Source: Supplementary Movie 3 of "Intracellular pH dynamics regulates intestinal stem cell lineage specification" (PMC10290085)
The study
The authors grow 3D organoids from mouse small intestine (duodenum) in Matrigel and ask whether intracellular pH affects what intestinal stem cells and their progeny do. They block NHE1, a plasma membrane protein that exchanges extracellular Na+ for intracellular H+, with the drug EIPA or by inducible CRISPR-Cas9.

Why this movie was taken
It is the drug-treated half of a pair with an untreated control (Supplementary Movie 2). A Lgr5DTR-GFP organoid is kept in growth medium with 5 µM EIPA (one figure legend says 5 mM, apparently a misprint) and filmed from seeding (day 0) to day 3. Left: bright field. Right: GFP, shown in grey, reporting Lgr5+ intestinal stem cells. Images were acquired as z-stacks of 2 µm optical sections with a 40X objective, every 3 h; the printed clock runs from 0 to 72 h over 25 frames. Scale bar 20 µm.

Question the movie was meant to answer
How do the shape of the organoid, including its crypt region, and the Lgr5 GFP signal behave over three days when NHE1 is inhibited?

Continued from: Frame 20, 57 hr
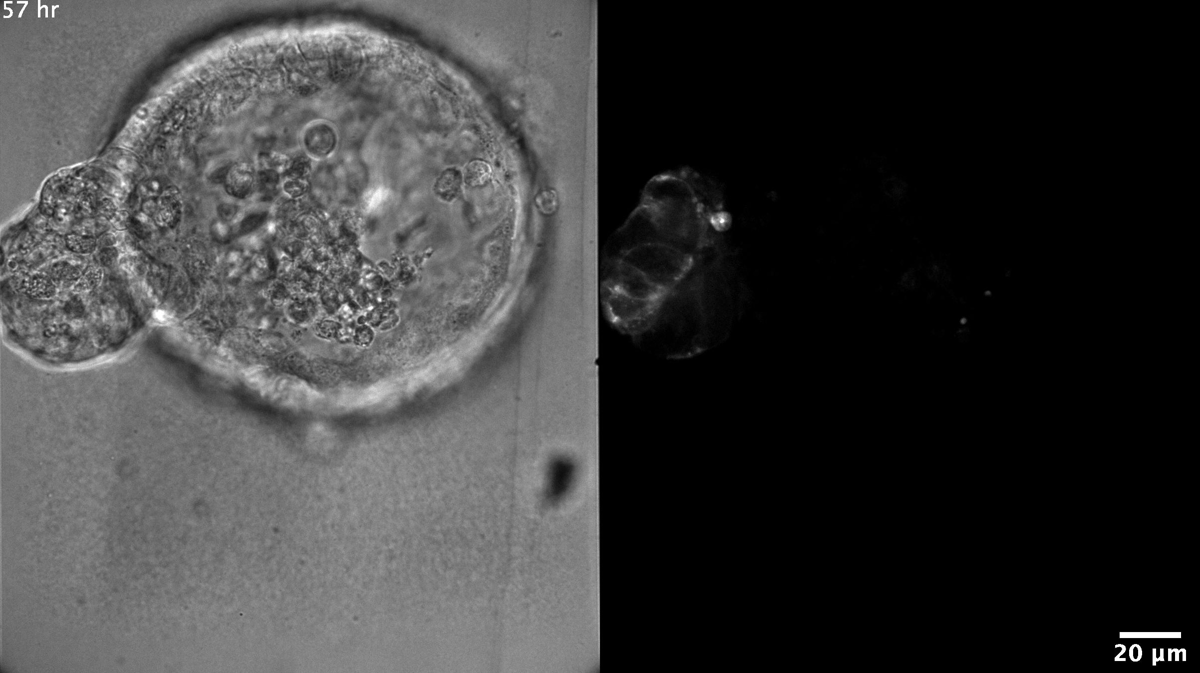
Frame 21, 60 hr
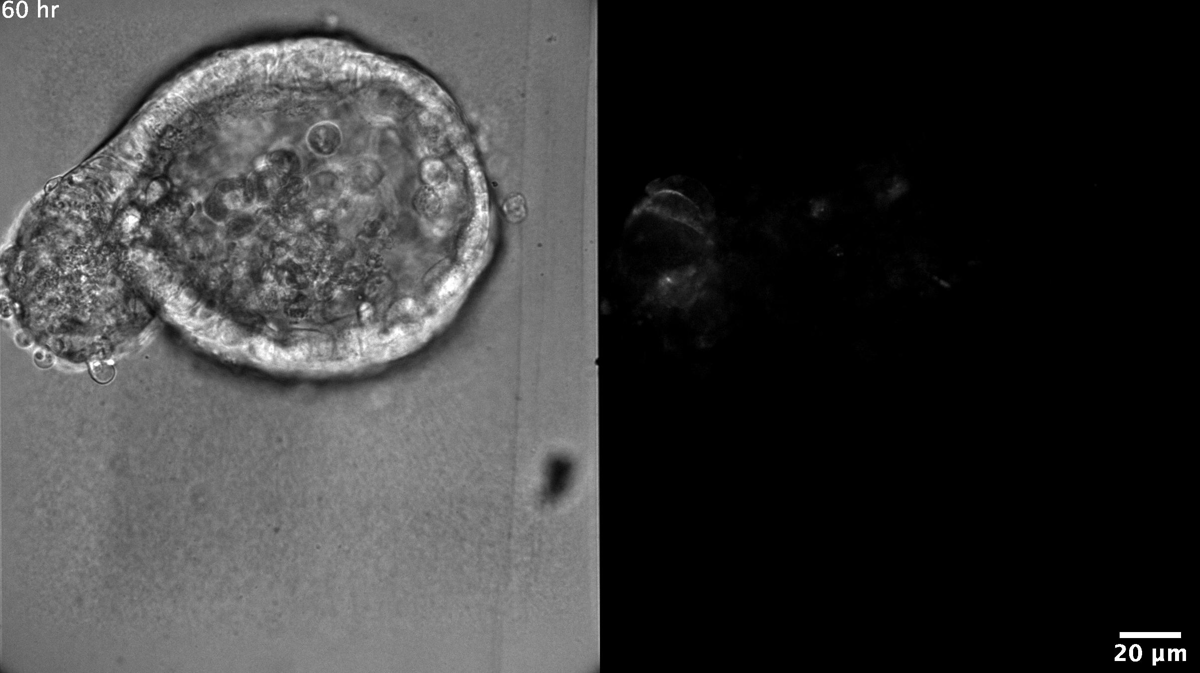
The cyst keeps collapsing, and now the Lgr5+ crypt itself looks damaged. The cyst falls from about 135 to 115-120 µm across, which would mean losing roughly another third of its volume if depth shrank in step. Its wall thickens to a bright band of columnar-looking cells, as expected when a stretched epithelium is released from pressure and its cells regain height, although a section nearer the equator would also sharpen the wall. The shed cells stay inside, so any leak is probably small or through a resealing gap.

The crypt keeps roughly its size but loses its clear cell borders and turns dark and granular, while small round bodies appear along its basal surface. These are probably blebs or cells extruded basally, signs of dying cells. Lgr5-GFP drops sharply to one arc near the neck and a diffuse patch. Together these changes make real stem-cell loss more likely than at earlier dimmings, though a focal shift probably contributes, and cause by EIPA cannot be separated from collapse or imaging stress.

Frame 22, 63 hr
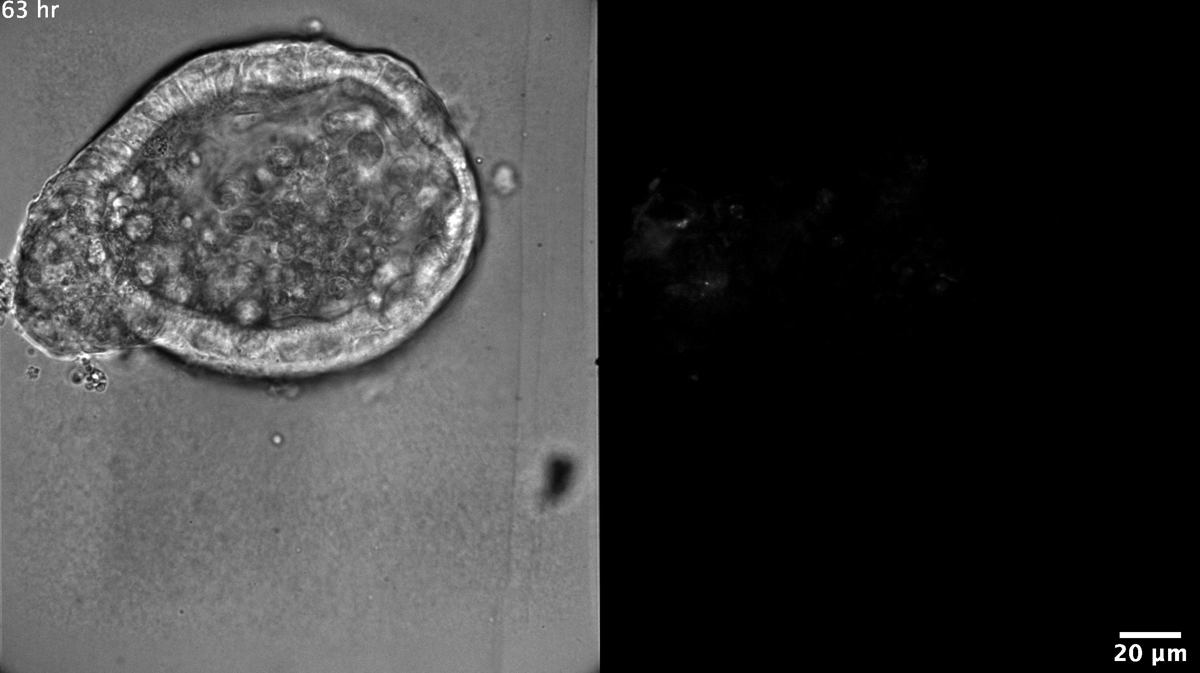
The crypt is now breaking down and flattening into the cyst, while the differentiated epithelium survives. The cleft at its neck nearly disappears, and its tip draws back at least 4 µm, so it forms a blunt, angular shoulder rather than a bud. The small bodies on its basal surface become clumped, granular debris, consistent with dying cells fragmenting after leaving the epithelium. More rounded cells crowd the lumen, especially at the crypt mouth, suggesting that cells are also being lost apically.

The last clear Lgr5-GFP arc breaks into faint patches and specks, and the total drops to about a quarter of its 60 h value. The crypt is fully in view and its edge is in sharp focus, so cropping or a focal shift alone is an unlikely explanation, and genuine loss of Lgr5+ cells or their expression is now better supported. Some specks may be autofluorescent debris.

The cyst shrinks only slightly, and its wall keeps a columnar row with clear lateral borders, so damage is concentrated in the crypt. Stem cells may be more sensitive to prolonged EIPA. An untreated organoid filmed on the same schedule still has brightly labelled cells at a crypt base at 63 h, which makes imaging stress alone less likely, although that is a single comparison.

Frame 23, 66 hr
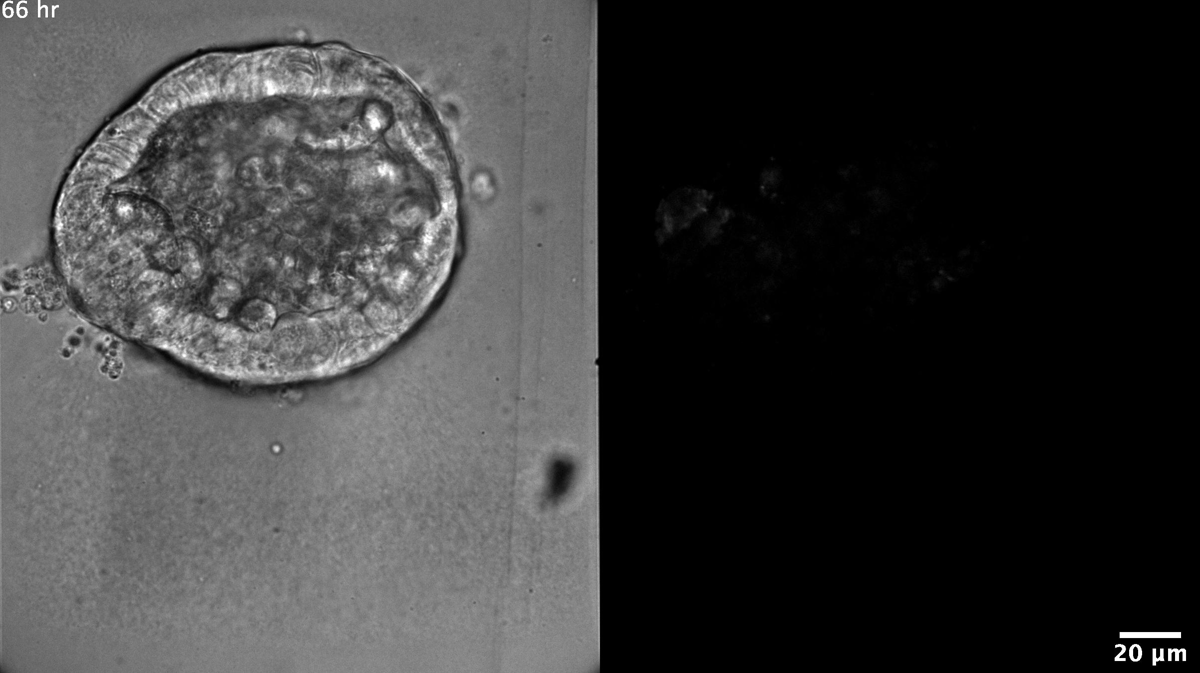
The crypt is now absorbed into the cyst, leaving a rounded organoid with a thick wall. Its former tip pulls back about 14 µm and the neck and angular shoulder disappear, while the clumped debris stays mostly outside, as expected if dead cells remain in the Matrigel when the living epithelium withdraws. The outer edge there is smooth again, so surviving cells have probably closed ranks over the damage.

The organoid shortens from about 150 to 130 µm at nearly unchanged width. Its wall thickens and bulges into the lumen at the old crypt, consistent with tissue drawn inward as pressure falls and cells contract. Distinct rounded cells at the apical surface elsewhere suggest extrusion there too, so damage may no longer be confined to the crypt.

Lgr5-GFP forms a faint, compact patch at the former crypt. A few weakly expressing cells may therefore persist, so the pool is severely depleted rather than demonstrably gone; autofluorescent dying cells could look similar.

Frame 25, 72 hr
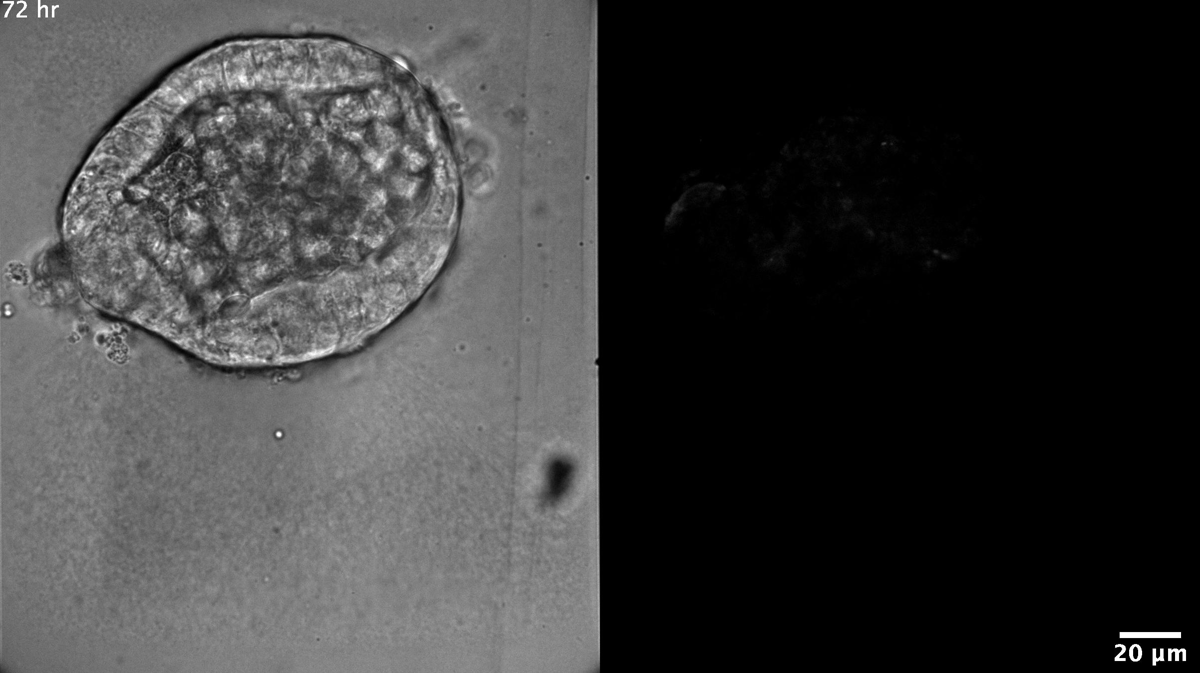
The organoid settles into a crypt-less, spheroidal state: after the collapse, its living epithelium holds together but does not bud again. Its outline stays near 130 × 110 µm, so the deflation has largely stopped. The wall remains thick, and tightly packed rounded, granular bodies fill the lumen more completely. The rounded cells at the apical surface at 66 h are no longer distinct by 72 h, which fits continued shedding into a closed cavity, although a changed section could also reveal more of the packed cells.

At the former crypt, the compact Lgr5-GFP patch breaks into specks by 69 h, then a thin, faint arc lies along the basal edge at 72 h. That arc could be a remnant of the Lgr5+ pool, but no ordered fan of stem cells returns, and total GFP is only a few percent of its peak.

Under EIPA, this organoid therefore started a crypt, never closed it into a narrow-necked bud, and finally lost it together with most Lgr5 signal. The untreated control, filmed on the same schedule, ends with budded crypts and an ordered row of labelled cells at a crypt base, though its GFP also dims. That contrast fits NHE1 supporting bud completion and niche maintenance more than the first bulging, but with one organoid each and a drug that hits other exchangers, the cause still rests on the CRISPR data.

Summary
The organoid is a closed epithelium in which Lgr5+ stem cells, probably interspersed with Paneth cells, form a crypt niche, while their progeny line a cyst and shed into its lumen. From 0 to 9 h under EIPA, the lumen inflates and the thick Lgr5+ pole begins to bulge. By 18-24 h that pole is a protrusion of wedge-shaped cells, but on a neck of about 60 µm, as wide as itself. It deepens between 24 and 36 h and its neck tightens only to about 50-55 µm, while the cyst swells and its wall stretches thin until 54 h. The Lgr5-GFP fan persists and is brightest at 51 h. Between 54 and 57 h the cyst abruptly deflates, probably through a leak. By 60 h the crypt is granular, with small bodies on its basal surface, and Lgr5-GFP has dropped sharply. The crypt flattens at 63 h and is absorbed by 66 h, leaving debris in the Matrigel. At 72 h a thick-walled spheroid remains, its lumen packed with probable shed cells and only a faint GFP arc at the former crypt.

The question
With EIPA present, this organoid starts a crypt and keeps its Lgr5+ cells for about two days, but never closes the crypt into a narrow-necked bud, and then loses both. Total GFP dips by a third in the first hours, recovers to its starting level by 48-51 h, falls to about a quarter of its peak at 60 h and to a few percent by 72 h. The untreated control, filmed on the same schedule, forms several buds on necks of roughly 35-40 µm by 48 h, keeps a thick-walled cyst, and still has ordered labelled cells at a crypt base at 72 h, although its GFP also dims. The movie answers the descriptive question clearly for shape and fairly well for GFP, since focal shifts and bleaching affect brightness. It answers only partly whether NHE1 inhibition is responsible: this is one organoid per condition, intracellular pH is not shown, and 5 µM EIPA exceeds the reported half-inhibiting dose for NHE2, NHE3 and NHE8 as well (PMC9159811).

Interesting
First, the cyst inflates while the crypt stays open, whereas the control cyst stays thick-walled and its crypts close. In other intestinal organoids lumen shrinkage is required for budding and early inflation keeps crypts bulged (PMC11999871). EIPA could therefore impair budding partly through reduced salt and water absorption rather than through pH in stem cells. I am fairly sure of the association, not of the cause. Draining the lumen under EIPA, or selectively blocking NHE3, would test it.

Second, cyst deflation (54-57 h) precedes obvious crypt breakdown (60 h), but Lgr5-GFP has already slipped by about a tenth at 54 h, and debris then collects on the crypt's basal side. Barrier failure could trigger niche loss, or early cell death could cause both. Debris also gathers outside the untreated organoid, so basal loss of cells may not be specific to the drug. Luminal dextran, live caspase and membrane reporters, and faster imaging would show the order and the route.

Third, the stretched cyst wall becomes thick and columnar as the lumen shrinks. Flattening may be a reversible response to pressure, which could also affect fate. I am moderately confident, because sectioning exaggerates thickness. Controlled inflation and deflation with 3D cell-height measurements and differentiation reporters would test it.

